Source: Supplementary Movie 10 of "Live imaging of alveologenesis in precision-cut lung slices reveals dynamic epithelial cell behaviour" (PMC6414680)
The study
The authors cut 300 µm slices of lung from young C57BL/6 mice, keep them alive in culture and film them for many hours, to watch how alveoli (the gas-exchange air sacs) form after birth. Lungs are inflated with low-melting agarose before slicing, and some may remain in the airspaces.

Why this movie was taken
It is part of the basic description of cell behaviour in slices during alveolus formation. The slice is from a mouse at postnatal day 4; no drug treatment is mentioned. It is a single brightfield view in grey, with no fluorescent marker, so cell types are not identified by label. Widefield microscope, ×40 air objective, 37 °C. The printed label gives 16 h duration, 10 min interval (the methods give 15 min) and playback at 24 frames per second. Scale bar 50 µm. The letter 'a' marks airspaces; the yellow dashed line follows an alveolar wall. The coloured arrows and white dashed arrow are drawn by the authors over a region of interest.

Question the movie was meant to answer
What do cells in the tissue and along the wall of an airspace do over 16 h?

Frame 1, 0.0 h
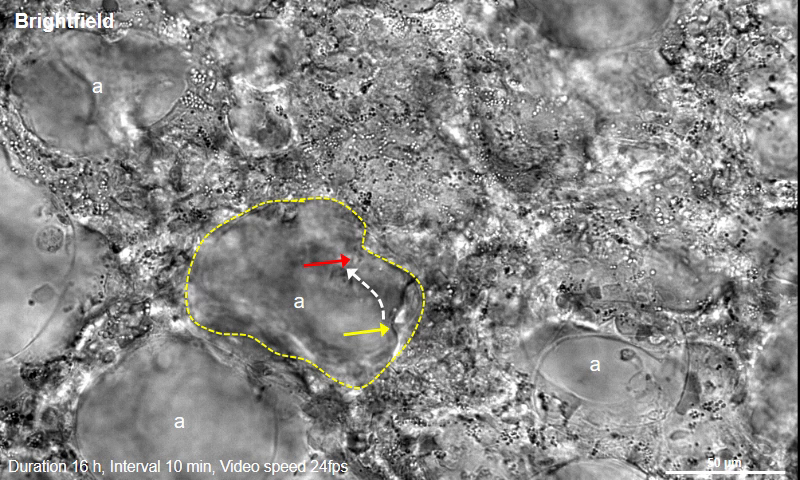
This is living lung at postnatal day 4, when mouse alveolus formation is getting under way. In lungs of this age, simple airspaces are separated by thick, cellular walls containing capillaries, fibroblasts and matrix. Flat type 1 cells and cuboidal, surfactant-making type 2 cells line them. In the usual account, septa then rise from these walls, with myofibroblasts and elastin at their tips, and divide the space to enlarge the gas-exchange surface; three-dimensional live imaging of slices argues instead for epithelium growing outward through mesenchymal rings (PMC11949025). The experiment asks how much wall cells move and rearrange during this remodelling in a slice that no longer breathes or carries blood flow.

At the start, the tissue still has its immature architecture: smooth, rounded airspaces, probably still holding some agarose, sit in broad, crowded tissue. The outlined airspace, roughly 100 µm across, has a lobed wall with an inward notch, which could be an early septal ridge or just where the slice cuts a curved wall. Many wall cells are packed with refractile granules, plausibly fibroblast lipid droplets or type 2 lamellar bodies, though brightfield cannot separate them. A round, granular cell about 11 µm wide lies in a neighbouring airspace, perhaps a macrophage or a shed epithelial cell. The authors' arrows trace a path of about 30 µm along the inner wall, beginning at a wedge-shaped, refractile cell on the wall, but one frame cannot show whether anything moves there.

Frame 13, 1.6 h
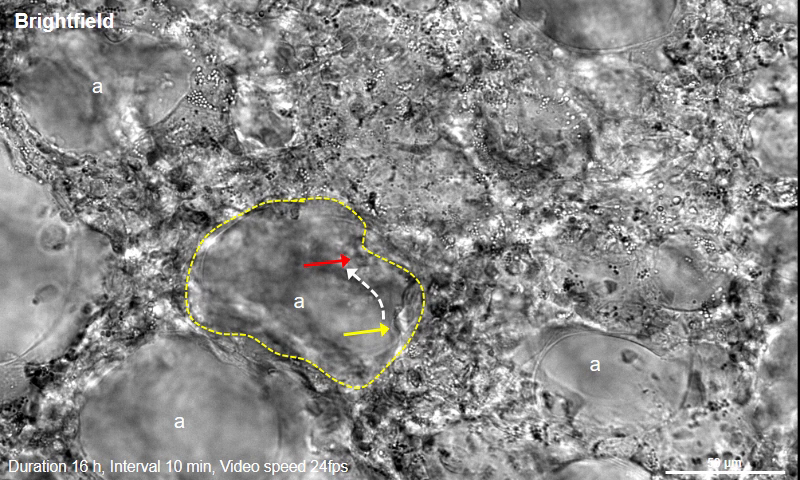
The alveolar wall holds its form while cells within it shift, so over these 1.6 h the activity is local remodelling, not a change in airspace shape. The outlined airspace keeps its lobes and notch, and no septum has grown inward. In the surrounding tissue, granule-rich cells and their refractile clusters change shape and position by several micrometres. That probably reflects actin-driven crawling and protrusion through the matrix, although some sharpening of deeper contours suggests the slice is settling through focus.

Along the inner wall, the bright, refractile structure at the start of the authors' path changes shape but stays there, so travel along the path has not clearly begun. Near the path's far end, small dark, rounded profiles come and go below the notch. They could be a motile cell passing through the focal plane, but cannot be followed as one cell. The cell in the right-hand airspace barely moves, perhaps because it is attached or held in agarose.

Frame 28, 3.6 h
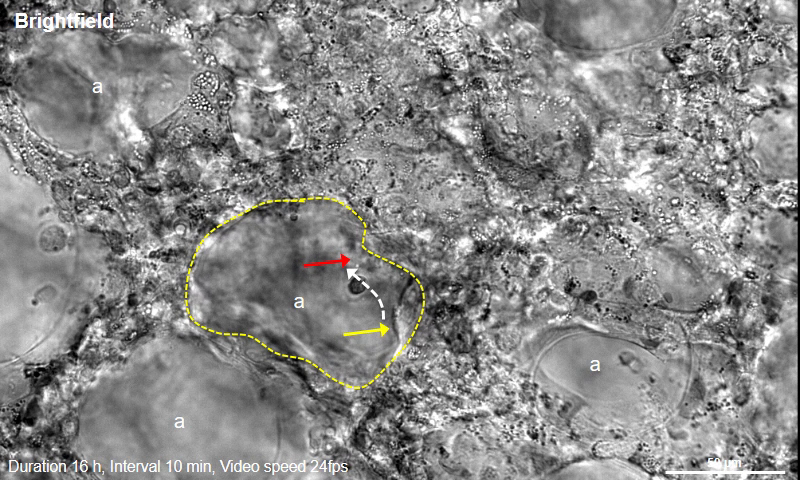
Beside the notch there are now at least two rounded, motile, loosely attached cells. At 2.1 to 2.3 h only one is clear, rounded and then stretched to about 12 µm. At 2.8 h a compact, dark body lies on the lumen side of the authors' path while a paler one sits against the wall, about 13 µm away. At 3.2 h the clear body is pale and near the notch; by 3.6 h a dark body about 8 µm across is back on the lumen side, at almost the same spot as at 2.8 h. This could be one cell stepping 9 µm toward the lumen or the second cell coming back into view, because the bodies shift by most of a cell width between exposures and cannot be followed one by one. Such quick shape changes and uneven steps fit amoeboid crawling by macrophages or other leukocytes, though shed epithelial cells rocking loose are possible, and some darkening may reflect depth.

The cell at the start of the path stays on the wall but changes from a wedge into a smoother, granular club, so it is reshaping before any clear advance. Beside the upper-left airspace, the upper of two groups of refractile vesicles gathers into a tighter cluster, suggesting that a granule-rich cell is rounding or repositioning, although sharper focus contributes. No new septum is evident.

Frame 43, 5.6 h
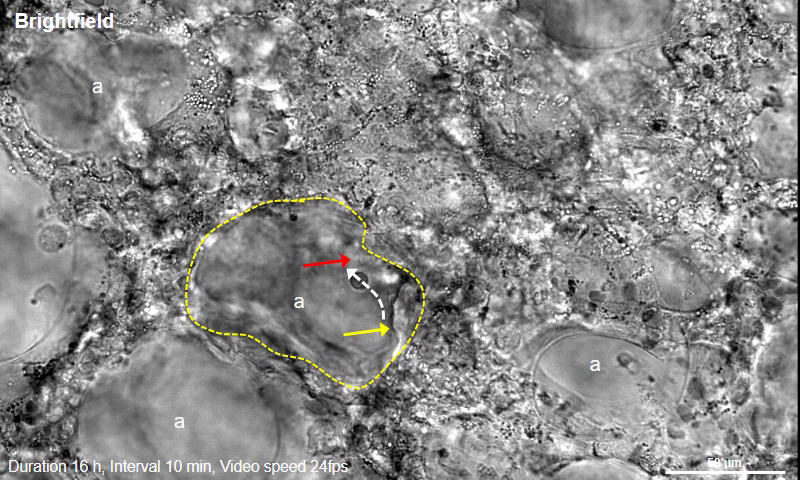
The wall cell at the start of the authors' path begins to lengthen along the wall, in the direction the authors marked. Its narrow base stays put while its rounded front advances about 3.5 µm between 3.6 and 5.6 h, and its inner face bulges about 2 µm into the lumen. The opposite wall of the same airspace does not shift, so this is local movement rather than drift of the slice. A slow, steady advance of an anchored cell fits actin-driven spreading along the matrix, as an epithelial cell might do on becoming flatter, although pressure from cells packed behind it could also push it inward.

The rounded cells near the notch behave differently, moving quickly without net progress. A dark body shifts about 6 µm back toward the notch by 4.5 h and one is again near the 3.6 h position at 5.6 h, changing from compact and dark to ring-like. Between it and the wall a small, pale, rounded profile at 5.3 h and a bright, refractile patch at 5.6 h probably show the second cell or a bleb coming into focus.

Beside the upper-left airspace, the upper vesicle cluster loosens while the lower one stays packed, so only part of the earlier gathering was transient. There is still no new septum.

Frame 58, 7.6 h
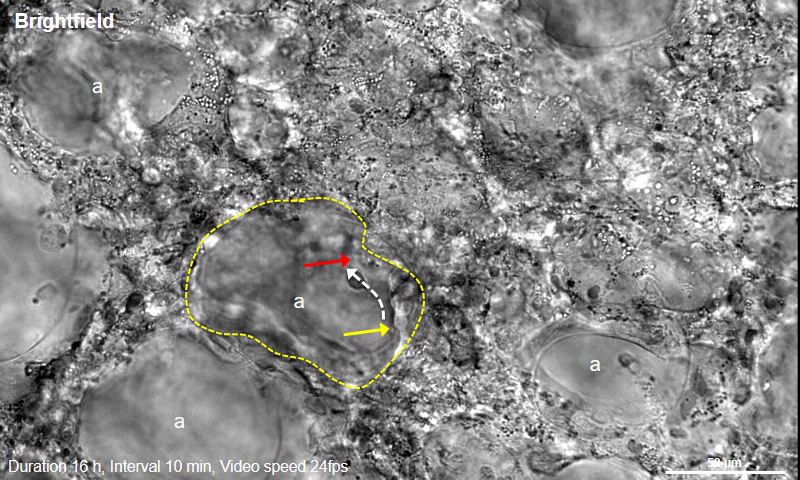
The wall cell on the authors' path keeps lengthening while cells in the thick tissue change shape. Its front advances about another 3 µm and its inner face moves about 2 µm further into the lumen. A rounded, pale knob about 7 to 8 µm wide becomes distinct between its upper end and the wall, so the bulge now holds more than one profile: either a second cell beside the first or a lobe of the same one. The base remains fixed, which makes this stretching or crowding rather than migration of a whole cell.

Where three airspaces meet, a dark patch already present by 4.7 h enlarges and rounds into a ring-like body about 7 µm across by 7.2 h. A cell contracting into a rounded form, a dying cell condensing or a cell moving into focus could each produce this, and nothing here separates them. A refractile sphere nearby is sharp at 7.6 h, while a dark granule cluster beside the outlined wall keeps its place.

Near the notch, two rounded bodies are again present at 7.2 h, about 8 µm apart and one paler than the other. A dark, compact body lies on the lumen side at 7.6 h, near the 5.6 h position. With two bodies, that return need not be one cell going back and forth. No septum has grown.

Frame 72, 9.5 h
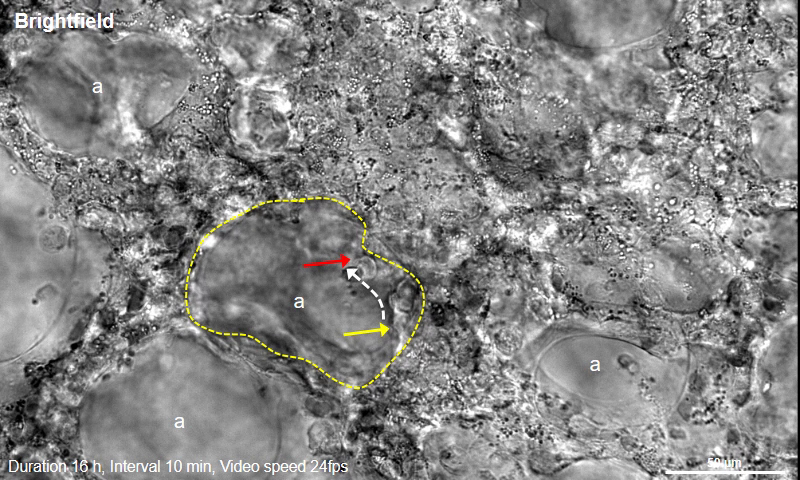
The wall cell on the authors' path goes on bulging inward, more slowly along the wall than before. Its front gains about 1 µm and its inner face about 2 µm, and the rounded knob beside its upper end stays sharply bordered, giving a lobed column of cells or cell parts. The wall here is thickening into the lumen, a local change in the real surface even though the dashed outline cannot show it.

Near the notch, two bodies stand well apart at 8.1 h, one dark and about 8 µm wide on the lumen side, the other about 13 µm away toward the wall. At 8.8 h one is flattened against the wall, and at 9.2 to 9.3 h two lie in contact. This favours two motile cells over one cell fragmenting, though small granules near them leave some shedding of material possible.

Where three airspaces meet, the compact dark body widens and becomes a longer form by 9.5 h, which fits a living cell rounding and then spreading better than one condensing, though depth may contribute. The refractile sphere was transient. The granule cluster beside the outlined wall loosens at about 8 to 9 h but is compact again at 9.5 h. In the small round compartment above the outlined airspace, several packed cell profiles gain clear borders, through cell movement or changing focus, and the vesicles beside it line up in a row, perhaps confined in a thin cell process. No septum has grown.

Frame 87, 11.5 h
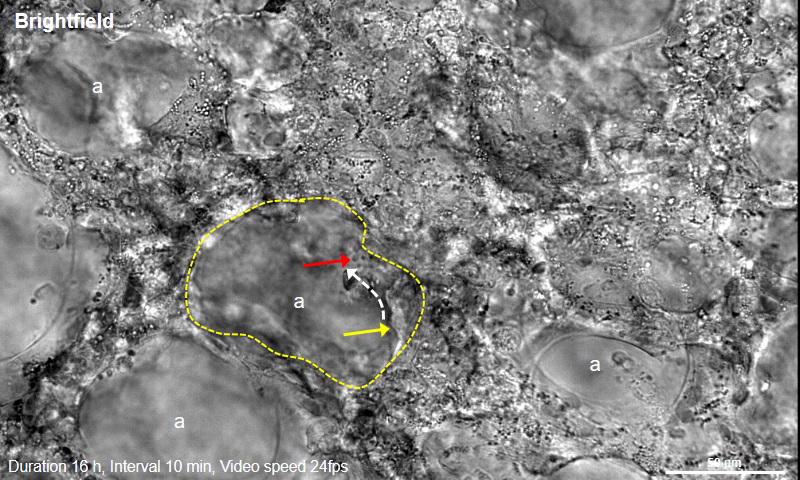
The wall cell on the authors' path keeps advancing while the rounded cells near the notch keep jostling beside it. The front gains about 2 µm along the wall and the inner face another 2 µm, so since 3.6 h the front has travelled about 9 µm, roughly 1.2 µm per hour. That pace is slow and one-directional. In slices from 3-day-old mice, most epithelial cells moved less than 2 µm net in 13 h and a motile minority 5 to 11 µm (PMC7658195), so an active epithelial cell could do this, although this cell carries no label. Its rounded knob becomes less distinct, perhaps as it flattens.

Near the notch, a pale, ring-like profile sits against the wall at 9.5 h. At 9.9 h a smooth, bright body touches a larger, granular one below it, and the pair remains visible at 10.0 to 10.4 h. Two cells in contact explain this best, though one cell with a large bleb is not excluded. A ring-like body is clear until 11.1 h, granular material replaces it by 11.2 h, and a compact dark body is back near the path's end at 11.5 h, so the cells stay active with little net travel.

Just outside the wall, the dark granular cluster, compact at 9.5 h, loosens unevenly. Beside the upper-left airspace, the packed vesicles thin out into smaller groups, as if their cell were spreading or leaving focus. No septum has grown.

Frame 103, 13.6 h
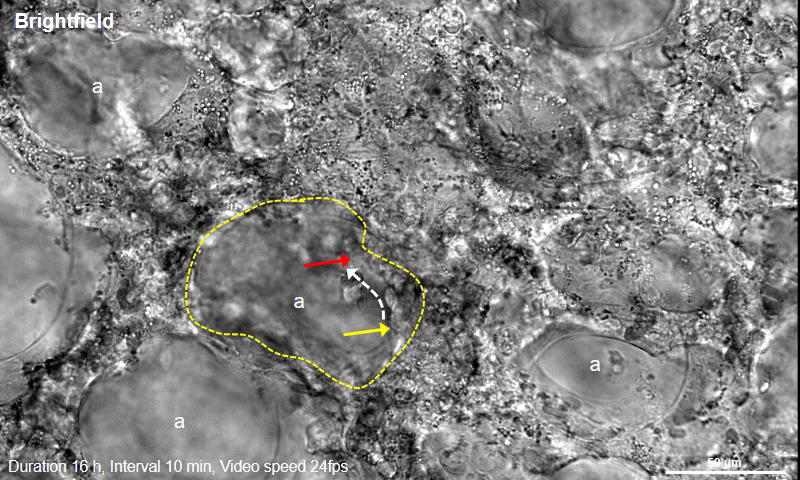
A granular cell that has lain in the far-left airspace since the start vanishes within one interval between exposures. It is still round and about 11 µm wide at 13.3 h; at 13.6 h it is gone, leaving a body about 3 µm across, and a slender, dark process about 11 µm long now hangs from the adjacent wall. Rupture, detachment, engulfment by a wall cell or sudden spreading onto the wall could each explain this. Its long stillness would suit a wall-attached macrophage, since those in mouse alveoli are sessile (PMC12890529).

The wall cell on the authors' path has almost stopped advancing, with its front and inner face changing by less than 1 µm. Its base pales but its leading end sharpens into a slim, bright, striated body, so the cell has reshaped and holds its new position instead of fading away.

Near the notch, two bodies separate clearly, one bright and one dark with centres about 10 µm apart at 13.1 h. At 12.7 h a thin, curved process extends from the pair, like a crawling cell's trailing tail. This strengthens the case for two motile cells.

Just outside the outlined wall, on the side away from the notch, a diffuse dark patch resolves into a ring-like body about 8 to 9 µm across by 13.2 h, then becomes irregular. Where three airspaces meet, the elongated dark form becomes curved and ring-like. Both fit cells contracting and repositioning, with focus contributing; death is not excluded. No septum has grown.

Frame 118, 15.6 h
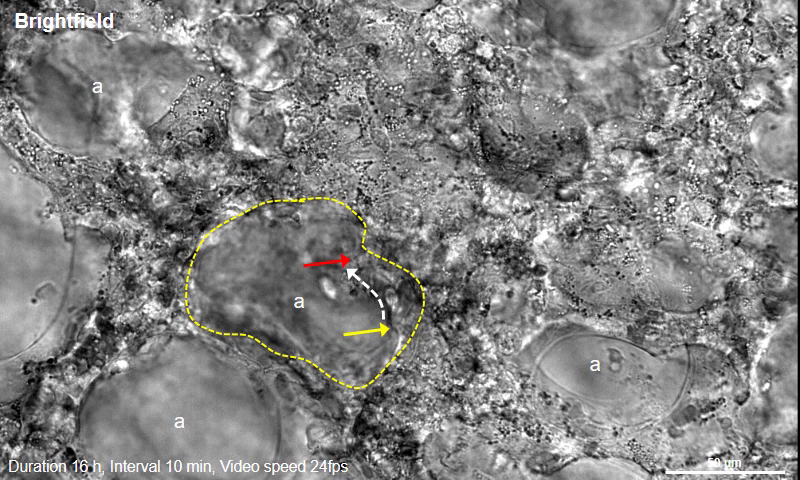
The lengthened wall cell holds its ground and may be probing further along the authors' path. At 14.4 h its bright leading end reaches about 5 µm beyond its usual limit toward the notch, then is back by 14.5 h. From 14.7 h fine strands run from near that end toward the notch, between the path and the wall. A brief protrusion and thin processes would suit a cell extending along the wall, but the long reach lasts only one exposure and focus could reveal it.

Near the notch, a rounded cell becomes highly refractile and moves toward the lumen unevenly. It is granular and ring-like until about 14.3 h, bright and compact at 14.7 to 14.9 h, and lies about 12 µm from its 14.7 h position by 15.6 h. The body is not seen as one bright form at 15.1 h, and it steps back by about 5 µm between 15.2 and 15.3 h. A separate dark, granular body stays nearer the path at 15.2 and 15.6 h. The pattern fits two leukocytes or loosened cells, one drifting or crawling lumenward; brightness may partly reflect depth.

Where three airspaces meet, the curved body shrinks to a compact dark one by 14.4 h, is missing at 14.5 to 14.9 h, and a dark body is there again at 15.1 h and about 6 µm away from 15.2 h. That return argues against disintegration and for a cell shifting in depth and position. In the far-left airspace the slender wall process shortens and lengthens. No septum has formed.

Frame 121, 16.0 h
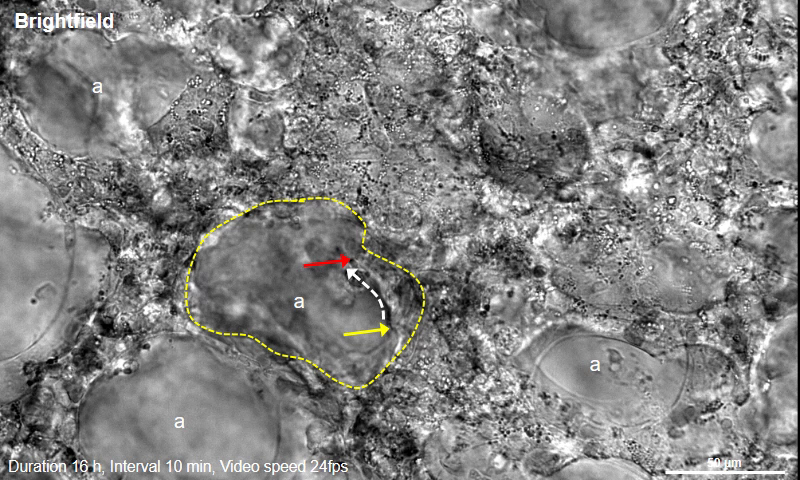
In the last frame a continuous pale band runs from the start of the authors' path almost to its end, hugging the marked curve. It reaches about 11 µm past the wall cell's previous front, and at 15.9 h it was not there in this form. A cell extending along the airspace wall would look like this, and the authors' arrows probably mark such an extension, but one exposure cannot show whether it persists or is only a change of focus.

The refractile cell in the lumen does not keep moving away. By 15.7 h it has shrunk to a small bright patch, and a paler, granular body with short, thin processes lies about 14 µm from it, nearer the path. At 15.9 h two rounded profiles sit side by side, about 9 µm apart. By 16.0 h the lumen holds only an indistinct grey form, while a dark, rounded body lies at the path's end, near the notch. This favours two cells shifting in position and depth; breakup of one is less likely but not excluded.

In the far-left airspace, the process hanging from the wall has broadened into a granular tongue about 14 µm long. The rest of the wall tissue shows only small shifts. Over 16 h, then, cells here round, spread and extend, and one stretch of wall bulges into the lumen, without a septum dividing the space.

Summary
At postnatal day 4, living lung has thick, cell-rich walls around simple airspaces that are about to be remodelled into alveoli. In this slice, without breathing or blood flow, cells kept moving for 16 h at two very different tempos. A refractile cell, or small column of cells, at the start of the authors' path lengthened slowly along the wall. Its base stayed fixed while its front advanced about 9 to 10 µm, almost all between 3.6 and 11.5 h, and its inner face bulged about 8 µm into the lumen. The opposite wall did not shift. It then held its position, and pale bands reached further toward the notch for single exposures at 14.4 and 16.0 h.

Near the notch, at least two rounded cells shifted quickly back and forth from about 2.8 h; a 12 µm lumenward shift by 15.6 h was uneven and not sustained. In the thick tissue, a body where three airspaces meet rounded, lengthened, disappeared and returned by 15.1 h, which fits a living cell changing shape and depth. A granular cell in the far-left airspace vanished between 13.3 and 13.6 h. Actin-driven motility probably powers most of these changes. No septum formed, but the wall was not static.

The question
Cells in the tissue repeatedly change shape and shift locally, and along the airspace wall one cell or cell group stretches in the direction the authors marked. The movie supports this well for the first third to half of the path: compare the wedge at 0.0 h, the lobed column at 7.6 h and the slim leading end at 13.6 h. Extension over the rest of the path rests on single frames. The rounded cells near the notch are separate and do not make this journey. Cell identity, whether one or several cells make up the column, and any link to septum formation remain unresolved. In a companion movie from the study, an EpCAM-labelled epithelial process lies along an airspace wall, so an epithelial cell is plausible here.

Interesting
1. The wall cell's slow, one-way extension could be a rounded epithelial cell flattening toward a type 1 shape. In slices from 5-day-old mice, about a quarter of traced type 2 cells went from round to flat over 72 h (PMC11949025). Crowding from cells behind it is the main alternative. Confidence is good that the front advanced, low on the cause. Membrane-labelled type 2 lineage tracing in three dimensions would decide.

2. The rounded profiles near the notch are often a pair (2.8, 8.1, 9.9, 13.1 and 15.9 h), sometimes clearly apart, and shift by several micrometres between exposures. Epithelial cells in comparable slices mostly move less than 2 µm net in 13 h (PMC7658195), although that net value is not directly comparable with back-and-forth steps. Leukocytes are therefore likelier. Confidence is fairly high that two bodies exist, moderate on what they are. CD45 and EpCAM labels with faster imaging would test it.

3. The granular cell in the far-left airspace sat still for over 13 h, then was gone within one interval, leaving a small remnant beside a new process from the wall that grew into a granular tongue by 16.0 h. Rupture, detachment, engulfment or spreading onto the wall are all possible. The disappearance from this focal plane is certain, the cause is not. A macrophage reporter with a death dye, imaged in three dimensions, would separate them.

